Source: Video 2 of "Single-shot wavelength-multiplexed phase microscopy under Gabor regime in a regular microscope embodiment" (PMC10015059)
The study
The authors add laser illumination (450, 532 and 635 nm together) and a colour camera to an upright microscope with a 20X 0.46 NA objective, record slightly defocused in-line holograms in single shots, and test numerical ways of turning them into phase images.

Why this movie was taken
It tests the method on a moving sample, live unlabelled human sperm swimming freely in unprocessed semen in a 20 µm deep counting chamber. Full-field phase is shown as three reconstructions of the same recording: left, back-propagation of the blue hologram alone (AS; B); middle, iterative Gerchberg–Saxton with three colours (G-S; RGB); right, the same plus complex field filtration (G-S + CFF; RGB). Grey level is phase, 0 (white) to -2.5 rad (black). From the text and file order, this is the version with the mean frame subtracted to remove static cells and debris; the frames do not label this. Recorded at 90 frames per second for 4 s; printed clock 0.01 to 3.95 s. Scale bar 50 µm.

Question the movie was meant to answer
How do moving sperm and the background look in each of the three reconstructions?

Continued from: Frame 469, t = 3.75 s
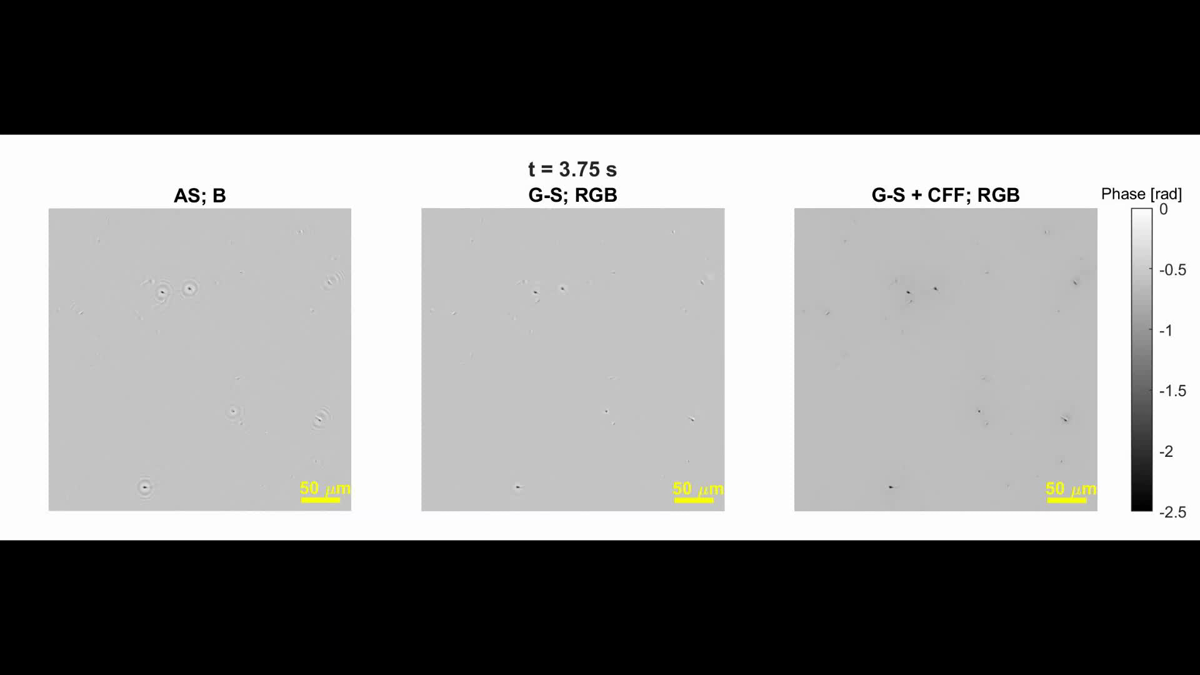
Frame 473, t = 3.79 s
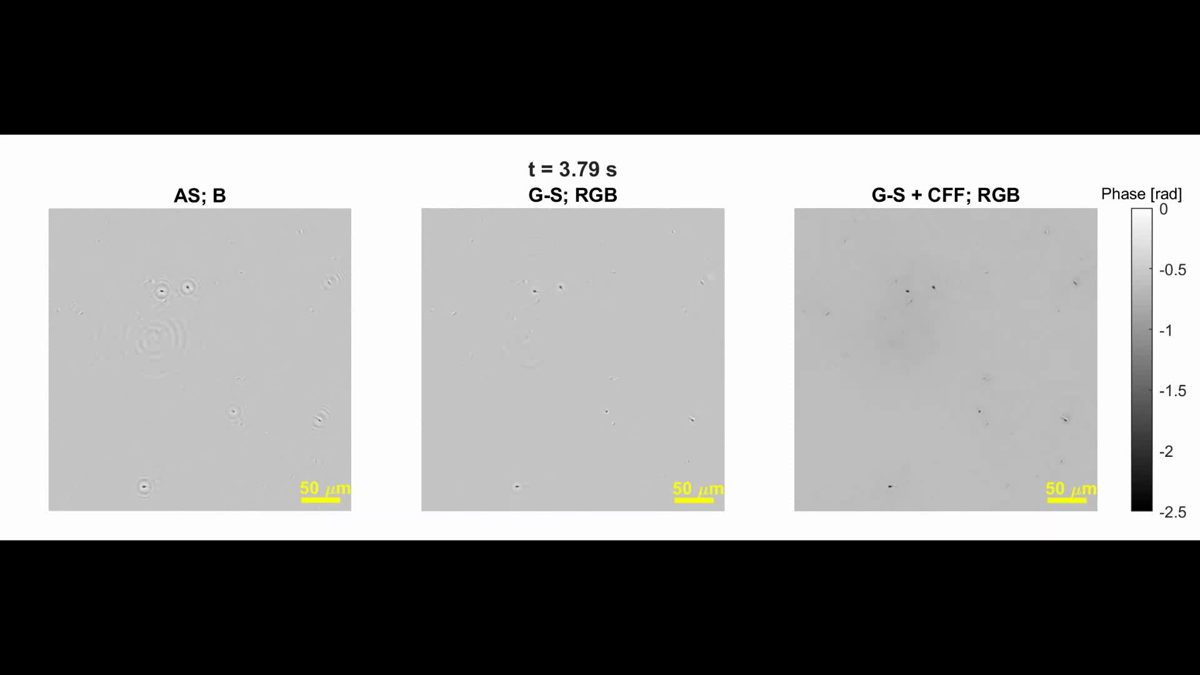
Both central sperm keep beating forward over this 0.04 s. The neighbour, which had nearly paused, now jumps about 3 µm obliquely up the field, while the leading cell gains only 1–2 µm and its head tilts closer to horizontal. Their spacing stays at about 33–34 µm, so the divergence pauses. Reading this as a burst of speed would be a mistake, because a step this short probably includes head recoil from the flagellar beat. The bottom head looks rounder as it creeps about 1 µm, consistent with wobble or rolling. The lower central and right-hand heads stay put.

A broad set of concentric rings, some 70 µm across, appears below the central pair, with no compact head at its centre. No sperm arrived there. The companion video without subtraction shows permanent broad rings centred within about 3 µm of the same spot, as dust or a particle resting far out of focus would make. Here the subtraction has probably failed to cancel them, perhaps because the illumination or the optics were briefly disturbed. The filtered reconstruction reduces them to a faint haze, and nearby cells do not visibly react.

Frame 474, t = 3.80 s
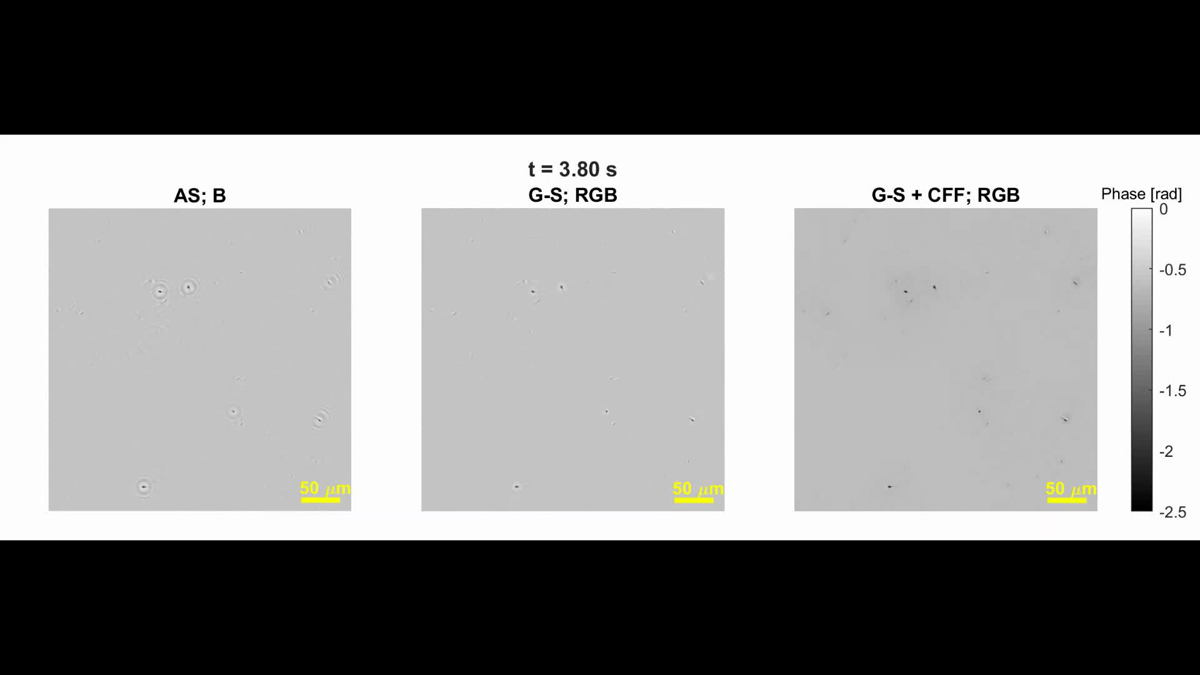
The leading cell of the central pair shows the sideways head swing that accompanies flagellar beating. Within about 0.01 s its head shifts some 2 µm away from its neighbour, while the neighbour swings about 1 µm the other way, so their spacing rises from about 33 to 36 µm. Taken as swimming, that would be well over 100 µm/s, far above the 20–40 µm/s these cells sustain. The two three-colour reconstructions place both heads at the same positions, so measurement error is small, and much of the step is probably head swing from one part of the beat, although the tail itself cannot be traced to confirm it. The bottom head looks slightly more elongated again without clear progress, fitting wobble or a partial roll. The lower central and right-hand heads do not move.

The broad rings have almost vanished. They persist in the unsubtracted companion video, so the object that makes them has not left: the momentary mismatch with the mean has ended. The swimmers show no visible response.

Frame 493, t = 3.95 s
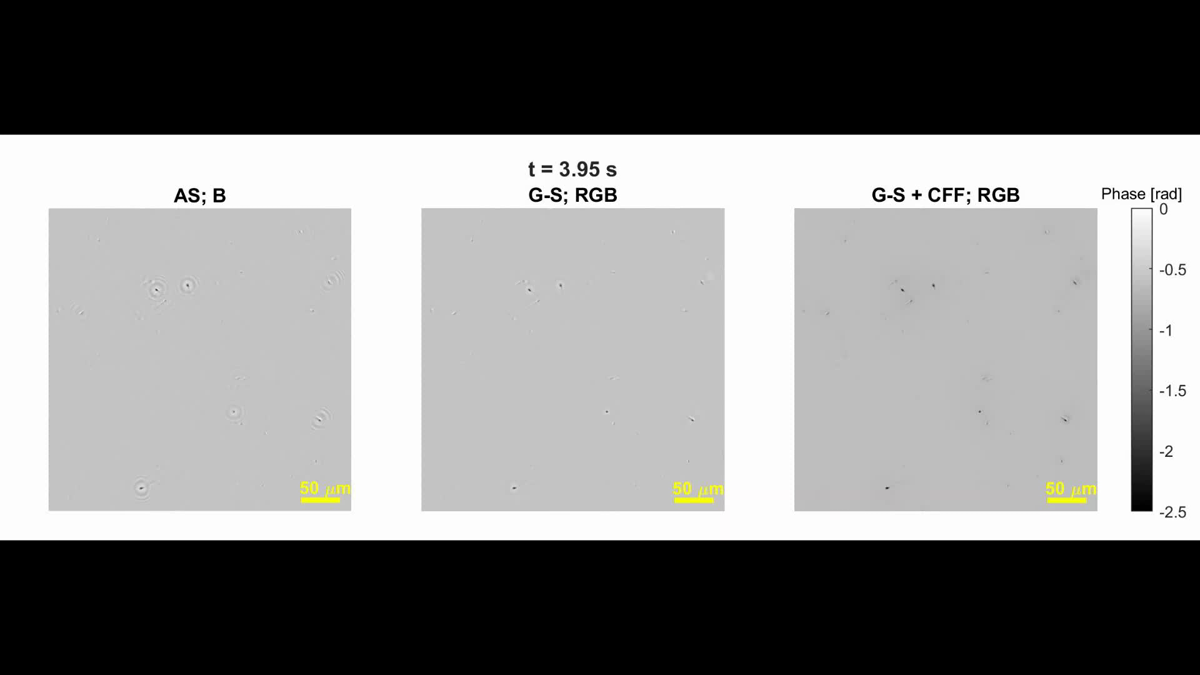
The central pair finishes the recording still swimming apart, each cell propelled along its own course. The leading cell's head makes little headway until about 3.87 s, edging 1–2 µm up the field, then gains roughly 4 µm almost straight outward by 3.95 s. Its neighbour rises only about 2 µm while its head swings some 3 µm toward the leader and about halfway back, and their spacing widens from about 36 to 39 µm. The neighbour's swing takes most of this 0.15 s, as expected if each flagellar beat levers the head from side to side several times a second. The leader's hold-then-run probably combines the same swing with steady thrust. The sudden step at 3.80 s is barely reversed, by about 0.5 µm at most, so I may have put too much of it down to recoil.

The bottom cell advances about 3 µm (near 20 µm/s, its usual pace) as its head tilts one way and then the other, again fitting wobble or rolling. The lower central head makes no clear progress.

The right-hand heads and small specks stay fixed, and several specks remain strong together. In the companion video these are stationary heads, each displaced slightly from its own average position and without a common direction, which argues against bulk flow carrying the swimmers.

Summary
Each human sperm pushes itself forward with bending waves of its flagellum, powered by dynein, while its dense head swings in reaction. The head delays light enough to be tracked, but the tail mostly does not. Five sperm swam on separate headings from 0.01 s, and stationary heads showed no common drift, ruling out a shared flow. In the four steady swimmers the head swung sideways about 7–8 times a second, by roughly 0.5–0.7 µm (root mean square) about the path; stationary heads scattered by less than 0.05 µm. The bottom cell was steadiest, averaging about 20 µm/s. The leftmost cell crossed two stationary heads without sticking and left the field near 2.85 s. The upper central pair closed from about 49 µm (0.01 s) to 26 µm (1.24 s) and 18 µm (2.40 s), then parted to 39 µm by 3.95 s; differing speed and steering explain this without attachment. The lower central cell slowed from a net 11 µm in the first 1.24 s to slipping back by 3.07 s. Heads changed tilt and contrast, through wobble, rolling, movement in depth or, at times, overlap with a stationary head. The two right-hand heads never progressed. In the companion video, the same recording without mean subtraction, they kept nearly constant contrast and crept only 2–3 µm, among some 30 other stationary heads. Their fading mid-recording is therefore produced by the subtraction. Speeds follow the printed clock, which advances about 0.013 s per new image; at the stated 90 frames per second they would be about 20% higher.

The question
The movie answers this clearly for appearance, but only partly for accuracy. Single-colour reconstruction surrounds each head with strong rings, reaching roughly 0.2 rad above background, and leaves the most fine grain. Three-colour Gerchberg–Saxton leaves compact heads with weaker rings, near 0.1 rad, though fringes persist at the upper right-hand head at 0.01 s. Added filtration removes the rings and darkens heads by about a quarter, but with mean subtraction its fine grain is close to that of Gerchberg–Saxton and it adds soft haze around cells. The benefit to the background is far clearer in the companion video, where fine grain falls to about a third of the single-colour level. At 3.79 s broad rings, permanent in the companion video, escaped subtraction for a moment; filtration reduced them to faint haze. Remnants of stationary heads are similar in all three. Positions of the central pair agree closely across the Gerchberg–Saxton, filtered and unsubtracted versions, so motion is preserved. Without a reference phase, none can be called quantitatively correct, and flagella are at best partly traceable.

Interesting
1. Both central sperm curved in the same sense, one by about 100° and the other by about 200°, while the leftmost cell turned the opposite way. Asymmetric beating or swimming near opposite chamber walls could do this. I am confident of the turning, not its cause. Tracking many cells in three dimensions, in shallow and deep chambers, would test it.

2. The lower central cell began beside a stationary head, worked away from it, then stalled and slipped back while its own head kept fading and returning. It may have begun sticking to the glass, or kept beating without useful thrust. The stall is clear, the mechanism a guess. Higher-magnification tail imaging and non-stick coatings could separate these.

3. Head tilt and contrast fluctuated during swimming, so phase might report rolling without labels. In other work all human sperm rolled in low-viscosity medium, but 36% did not rotate in viscous, non-capacitating medium (PMC10729817), so rolling cannot be assumed in semen. I am moderately sure of the fluctuation, less of rolling, since focus, overlap and background subtraction also alter contrast. Analysing every image without mean subtraction, alongside depth tracking and resolved tail beats, would test it.

